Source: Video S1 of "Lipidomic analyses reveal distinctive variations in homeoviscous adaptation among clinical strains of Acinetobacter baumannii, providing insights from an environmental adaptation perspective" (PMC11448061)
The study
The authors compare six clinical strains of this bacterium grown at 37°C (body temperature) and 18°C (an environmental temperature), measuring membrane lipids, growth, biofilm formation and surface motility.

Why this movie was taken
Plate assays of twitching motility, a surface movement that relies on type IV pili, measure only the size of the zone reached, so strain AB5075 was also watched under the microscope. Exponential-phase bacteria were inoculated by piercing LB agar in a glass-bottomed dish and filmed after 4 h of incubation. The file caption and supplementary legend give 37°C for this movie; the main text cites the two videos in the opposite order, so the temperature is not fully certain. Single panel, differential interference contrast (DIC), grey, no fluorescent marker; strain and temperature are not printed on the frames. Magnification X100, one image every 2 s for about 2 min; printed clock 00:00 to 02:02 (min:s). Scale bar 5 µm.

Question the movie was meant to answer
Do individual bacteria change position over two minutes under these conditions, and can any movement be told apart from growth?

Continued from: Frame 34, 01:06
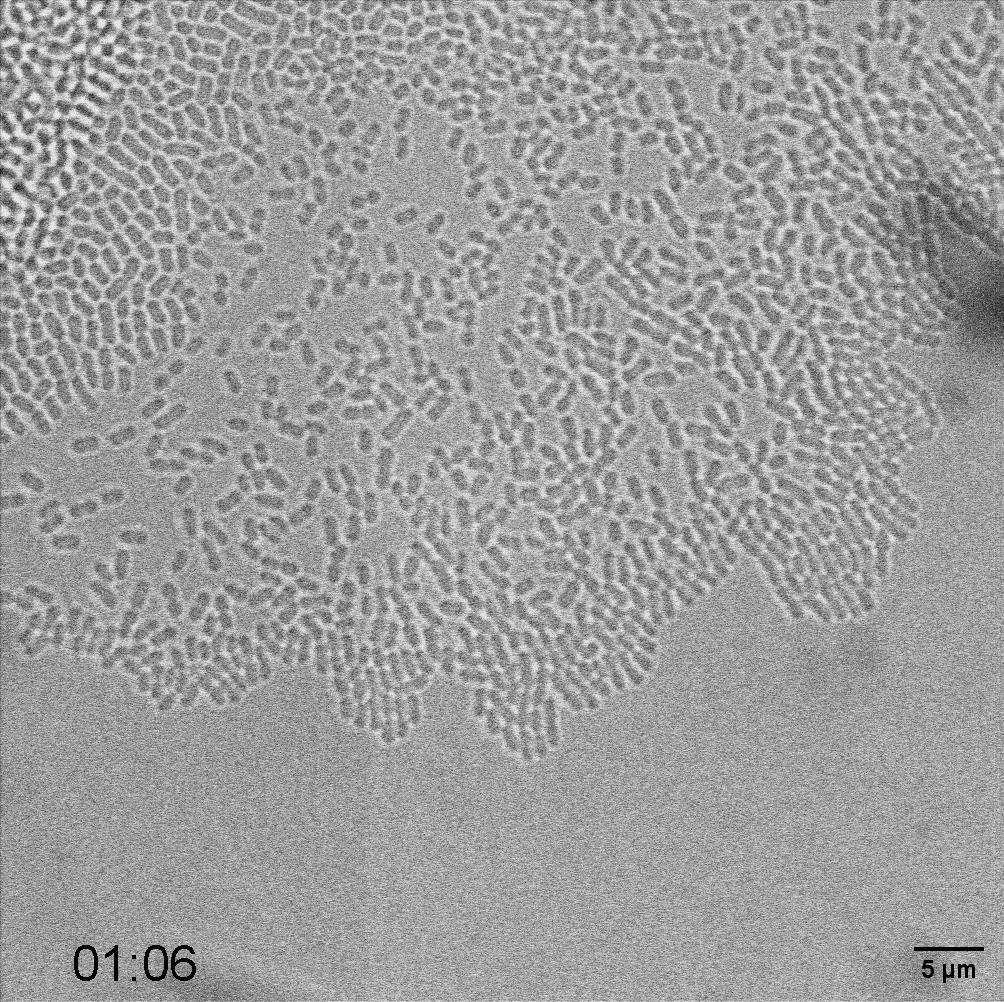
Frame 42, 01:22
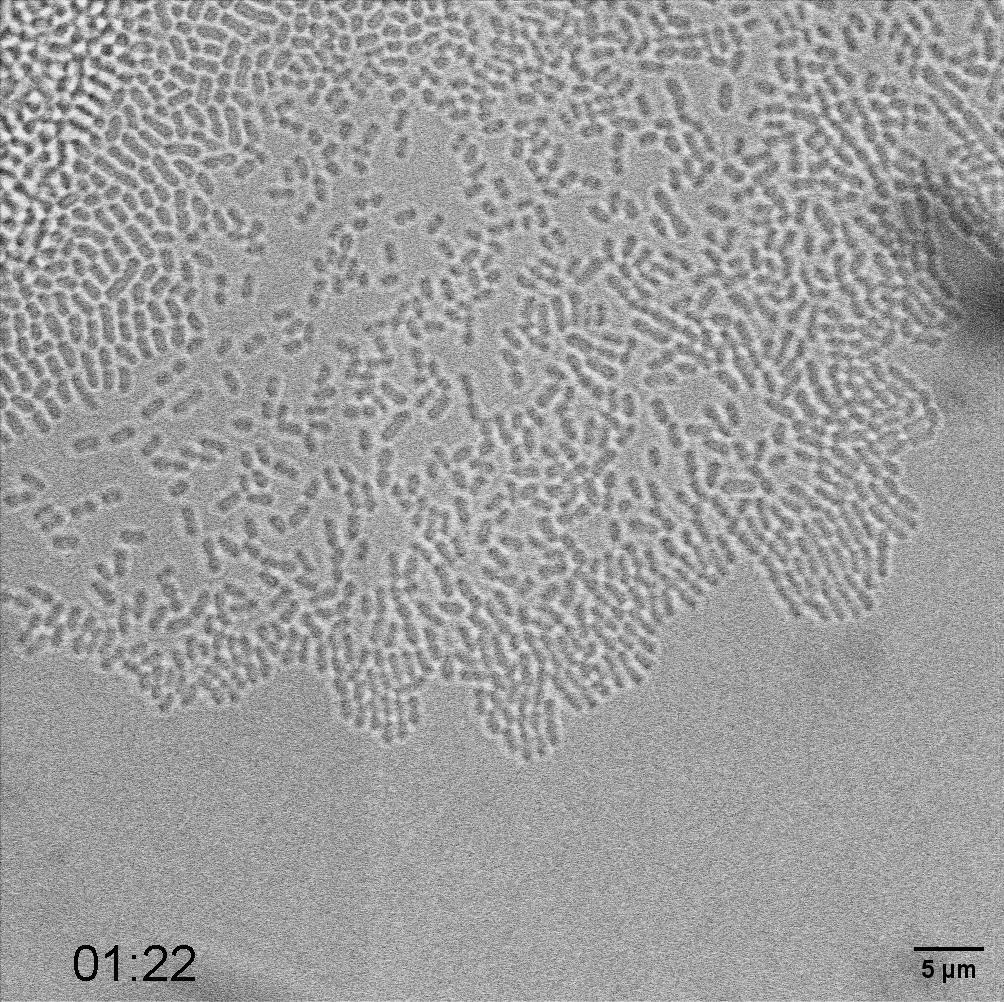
Bacteria both tighten and undo side-by-side contacts in this interval. In the denser interior, several angled cells next to the comb draw into a nearly parallel stack by about 01:20, while much of the comb survives. Uncoordinated pilus pulls could bring cells together, with rod shape and crowding then favouring alignment; DIC cannot show which cells pull and which are pushed.

In the open space beside the packed sheet, the pair that has lain side by side since 00:42 parts: from about 01:10 the long rod slides back by the way it came, covering about 1.6 µm by 01:22, while its partner stays. The contact lasted nearly half a minute, so it was held by something weaker than permanent adhesion, and the return suggests that the rod's pull changed direction, perhaps by gripping with its other end.

The cell-free lane persists in part, but cells now encroach on one end, so such gaps seem to be continually remodelled.

At the front, cells finish filling the notch between the middle lobes. Its rim advances about 0.4 µm more, nearly stops by about 01:16, and lies a little over 1 µm beyond its starting place. The lobe tips gain only about 0.05 µm. Cells may enter this sheltered corner more easily than they part agar from glass ahead.

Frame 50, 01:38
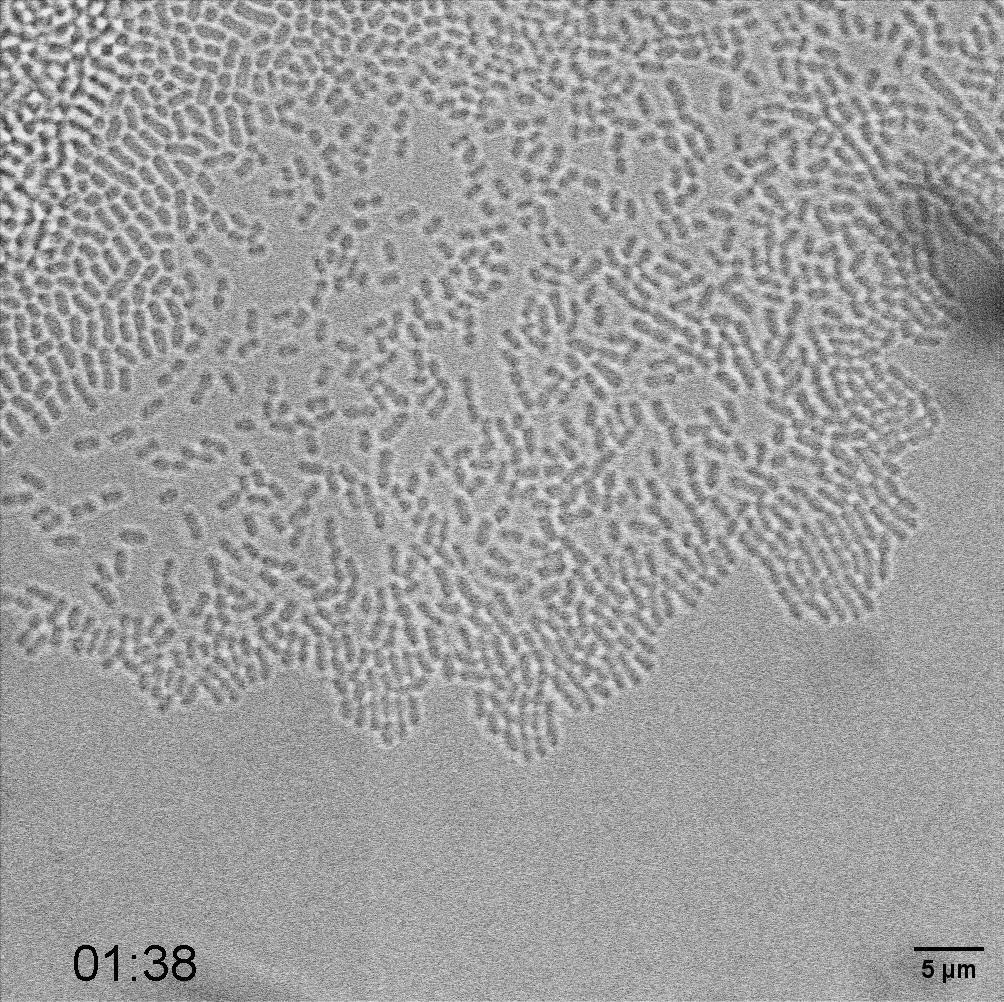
Side-by-side packing in the interior is proving reversible. The comb that formed by 00:58 keeps much of its alignment until about 01:32, then loosens, and by 01:38 its cells lie at mixed angles with part of the adjoining stack disrupted too. An arrangement that held for over half a minute came apart in a few seconds, probably when pilus pulls or shoving neighbours overcame weak cell-to-cell adhesion.

This weakens the idea that side contact alone restrains the front. Its lobes share that geometry yet stay in register, moving outward together at only about 0.25 µm per minute, so denser packing and agar confinement probably matter more.

New order also appears: toward the smaller lobes, separate cells join a crosswise end-to-end chain by about 01:32 and remain so. Beside the packed sheet, an upright cell that had no touching neighbour slides about 2.5 µm toward the front between 01:26 and 01:38, at roughly 0.2 µm/s, and another cell shifts about 1 µm with a slight turn between 01:32 and 01:38 and then rests. Such runs by uncrowded cells are hard to explain as shoving. The cells' fuller look at 01:30 is a passing focus change, not growth, which should add only 0.01–0.02 µm here.

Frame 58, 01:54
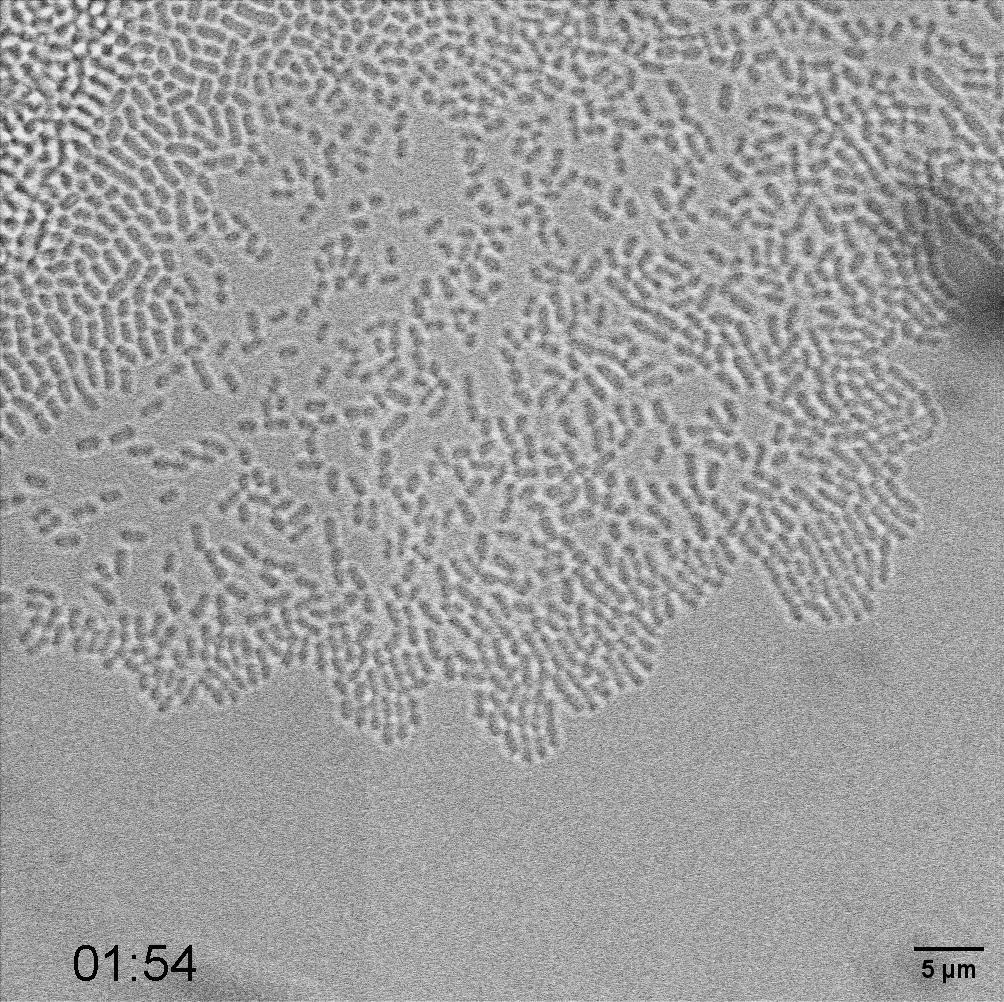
Small groups in the interior keep gathering and separating. Behind the smaller lobes, loosely angled cells draw by about 01:48 into a compact oblique stack, which holds to 01:54 and leaves open ground on its frontward side. A stack may last when its members' pulls balance or the rods adhere, and fail when one pull wins, although DIC cannot show which cells pull. Beside the packed sheet, the long rod that left its partner after 01:10 keeps going, turns more upright and comes to lie beside a different cell by about 01:54, so one bacterium has now made, broken and remade a side-by-side contact.

Movement is widespread rather than confined to crowds. Over a typical minute, about half of the interior cells have shifted by more than 0.3 µm or clearly turned, and well-separated cells have done so about as often as those with several near neighbours. Only the packed sheet, and to a lesser extent the dense front, holds its cells in place. Pili probably grip the glass or agar as well as other cells, and tight packing rather than isolation is what restrains movement.

The lobes have crept about 0.3–0.6 µm outward since the start. Micrometre-scale regrouping remains far larger than the elongation of single cells, at most about 0.1 µm, and points to motility with slow expansion.

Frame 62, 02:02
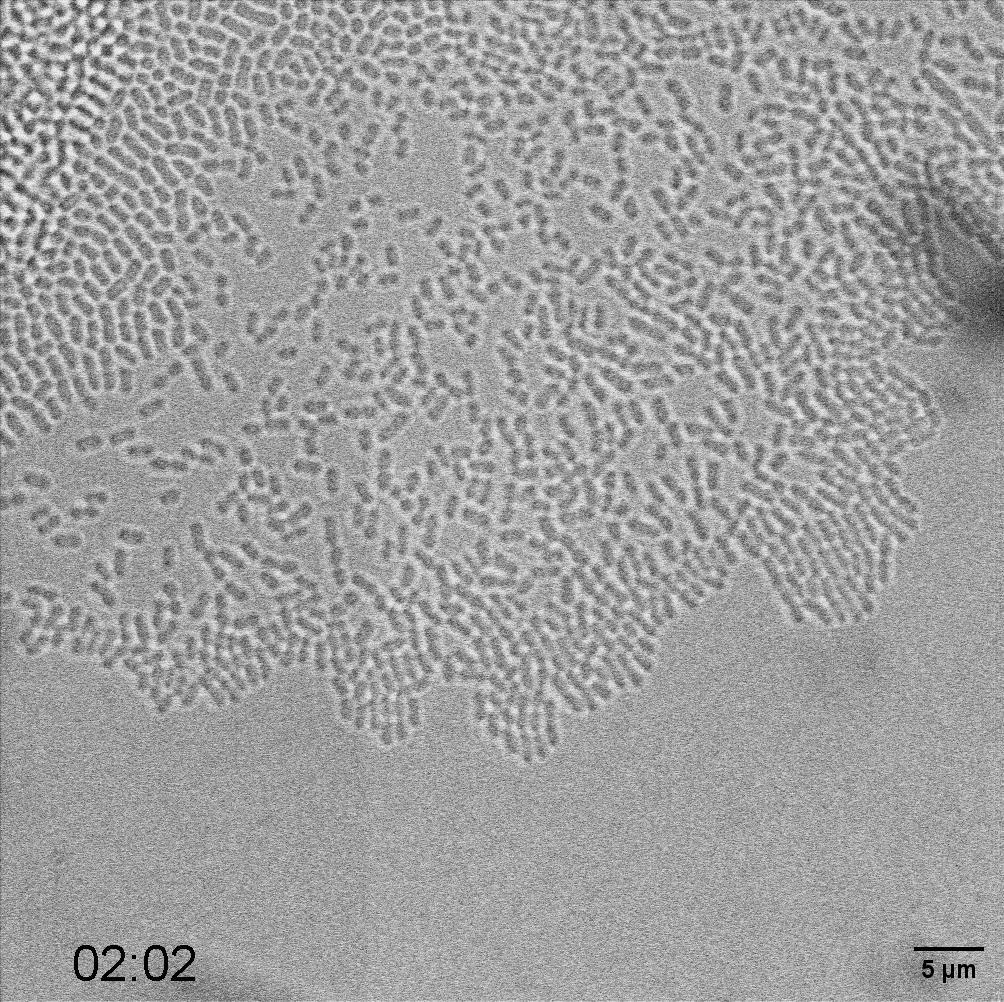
The bacteria are still rearranging locally while the front creeps. In the denser interior, several short cells come to stand upright and closely side by side by about 01:58 and hold to 02:02, close to where the earlier comb dissolved, while groups nearby shift partners. In the open space beside the packed sheet, one member of an end-to-end pair moves about 1.1 µm toward its neighbour and slides partly alongside it, while other single cells stay put. This is compatible with a pilus gripping that neighbour, but one approach could be chance.

The lobes end 0.3–0.6 µm beyond their starting positions while the packed sheet has not moved. Over two minutes, individual cells have therefore changed position, by micrometres in seconds, whereas growth should have added only about 0.1 µm per cell, or less if the culture was at 18°C; cells that stayed in place lengthened by no more than about 2%. Bursts, runs and reversals favour twitching, but without a pilus-deficient mutant or visible pili this remains an inference. The small advance compared with the movement behind it is not lack of motility: uncoordinated moves largely cancel, and expansion into the agar–glass wedge at this pace would need a longer movie.

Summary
*Acinetobacter baumannii* lacks flagella, but many strains twitch by extending type IV pili, gripping a surface or neighbour and retracting. Here, bacteria beneath agar rearrange mostly inside a dense, lobed front. At any moment most cells are still, yet over a minute about half of the interior cells shift by more than 0.3 µm or clearly turn. One cell beside the packed sheet makes jumps of 0.7–1.5 µm at up to 0.5 µm/s between rests. A longer rod glides about 4 µm from 00:24 to 00:42, lies beside another cell for nearly half a minute, slides back and joins a different cell by 01:54. A side-by-side comb stands from 00:58 until about 01:32. Pilus pulls probably drive these moves, with shoving and adhesion shaping the groups.

The front creeps throughout. Its lobes move 0.3–0.6 µm outward, roughly 0.25 µm per minute, and the notch between the two middle lobes fills by about 1.2 µm, mostly from 00:40 to 01:15. The packed sheet stays fixed.

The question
Individual bacteria clearly change position: compare 00:06 with 00:10, 00:24 with 00:42, and 01:26 with 01:38. Growth should add only about 0.1 µm per cell in two minutes, so micrometre moves in seconds, turns and reversals are distinguishable from growth. In the paper's other video, labelled 18°C, cells keep their places to within about 0.15 µm for two minutes, so imaging noise does not create such moves.

Growth also looks smaller than a 20–40 minute doubling time predicts (4–7% in two minutes). Cells that stayed in place lengthened by about 1% or less, and the packed sheet did not expand measurably in its plane, though confinement or upward stacking could hide growth there. The lobes stretched by only about 2%, and their bases already moved about 0.2–0.3 µm, so much of the tip advance comes from behind, by cells pushing or pulling into the front. Their share cannot be settled. Pili are invisible, so twitching remains the best inference, with passive jostling not fully excluded. The uncertain temperature prevents firm comparison with the other condition.

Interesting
1. The notch fills more than the neighbouring tips advance. Cells may enter sheltered edges more easily than they pry agar from glass. Confidence in the filling is good, in its cause low. Edge tracking in longer movies, with growth-arrested cells and a mutant lacking the pilin PilA, would separate pushing from pulling.

2. Well-separated interior cells are displaced about as often as crowded ones; only tight packing, in the sheet and partly at the front, restrains them. Pili therefore probably grip glass or agar as well as neighbours. Confidence is moderate, because crowded cells are hard to follow individually. Fluorescently labelled pili would show what each cell grips.

3. Stacks form, dissolve and re-form. In the related *Acinetobacter baylyi*, pili emerge in a line along the cell's long axis and sit at the junctions between cells (PMC9596432); if *A. baumannii* shares this, lateral pili could favour side-by-side contacts. Retraction, adhesion, capillarity and rod packing may all compete. Confidence is good for reversibility, low for mechanism. Contact lifetimes could be compared in mutants lacking the retraction motor PilT or capsule.

